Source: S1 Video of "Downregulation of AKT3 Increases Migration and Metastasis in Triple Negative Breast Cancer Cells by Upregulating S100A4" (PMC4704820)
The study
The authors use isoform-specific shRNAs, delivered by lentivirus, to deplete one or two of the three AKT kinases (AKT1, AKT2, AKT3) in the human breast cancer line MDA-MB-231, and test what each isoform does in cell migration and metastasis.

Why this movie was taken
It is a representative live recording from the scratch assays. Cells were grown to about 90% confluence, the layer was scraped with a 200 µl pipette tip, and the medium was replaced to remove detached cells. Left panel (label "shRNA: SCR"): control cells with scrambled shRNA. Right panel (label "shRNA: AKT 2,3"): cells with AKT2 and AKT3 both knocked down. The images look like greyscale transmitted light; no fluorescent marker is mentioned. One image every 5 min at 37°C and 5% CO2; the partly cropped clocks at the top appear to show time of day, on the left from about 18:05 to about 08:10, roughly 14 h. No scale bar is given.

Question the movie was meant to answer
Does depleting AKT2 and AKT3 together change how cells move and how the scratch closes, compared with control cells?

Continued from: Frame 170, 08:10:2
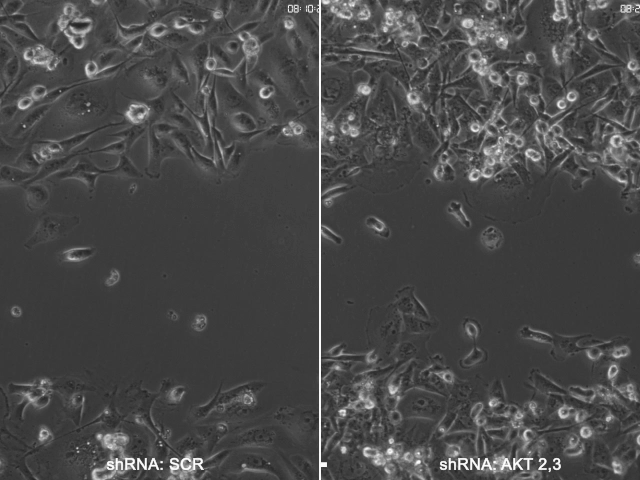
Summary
MDA-MB-231 cells fill a wound as loosely connected individuals. They probably use Rac- and Arp2/3-driven lamellipodia and myosin-driven rear retraction, with division adding cells. At 18:05 both layers are newly wounded. By 23:25 spindles and fans line both margins, but much protrusion is cancelled by withdrawal. Knockdown cells repeatedly round, bleb and re-spread, and control cells round and recover too.

From about 03:10 a branched knockdown pair leaves the lower margin and separates by 03:55; a control spindle also comes free by 03:55. A knockdown lamella opens around 04:30 and persists, while a lower fan-fronted group advances from 05:45 to 08:10. Rounded cells become paired bodies throughout: in the control at 20:35, 21:50, 02:30 and 03:55, and in the knockdown at about 05:15 and 08:05. Some collapses of front cells were therefore mitotic entry.

Little changes in any half hour, but small gains accumulate: by 08:10 the mean gap has shrunk by about 44% in the control and 55% in the knockdown, and both remain open.

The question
The movie answers this partly. Cells depleted of AKT2 and AKT3 still polarise, spread, detach and divide, so full levels are not required (03:10, 05:15, 08:10). Knockdown leaders reach farther into the gap and leave the narrowest remaining distance. The larger percentage closure, however, mostly reflects a knockdown gap that started over a tenth narrower: the distance covered is nearly the same in both, and the control's is a minimum because its lower margin starts at the edge of view. The knockdown layer is also denser, and its clock seems about 10 min ahead. The paper's two companion movies appear to reuse this same control recording, so they add no independent control; in one of them, AKT1 and AKT3 depletion closes over 80% of a gap that started about as wide as the control's. Against that, the AKT2 and AKT3 effect here is small. In other breast cancer work AKT1 tends to restrain migration, AKT2 to promote it, and AKT3, less studied, may restrain it (PMC6873690), so removing AKT2 and AKT3 together could have opposing effects that partly cancel; that is a guess. The frames suggest preserved, possibly more exploratory migration, but do not establish faster closure. Replicate wounds, tracking and knockdown measurements would be needed.

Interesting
1. Rounding has at least two meanings. Bubbly knockdown cells re-spread around 23:25 and 02:25, which could reflect switching between contractile and adhesive states, whereas large smooth balls, as at 04:35 in the knockdown and 02:05 in the control, go on to become pairs. I am confident of both outcomes, but not that AKT causes either. Test: track cells with myosin, paxillin, histone and caspase reporters, with and without ROCK inhibition and isoform rescue.

2. Broad spreading does not guarantee fast travel. The knockdown lamella lasts from 04:30 to 08:10 yet its edge gains only about two rounded-cell diameters, and an isolated flat control cell hardly moves from 23:25. Strong adhesion or missing cues from neighbours could explain this. I am confident of the pattern, unsure of the cause. Test: image actin and adhesion turnover at controlled densities.

3. Knockdown leaders advance in a small group at the lower margin (05:45, 08:10), despite this line's weak junctions. They may follow matrix tracks or transient contacts, or be dividing neighbours; confidence is low to moderate. Test: mosaic labelling, lineage tracking and junction staining.

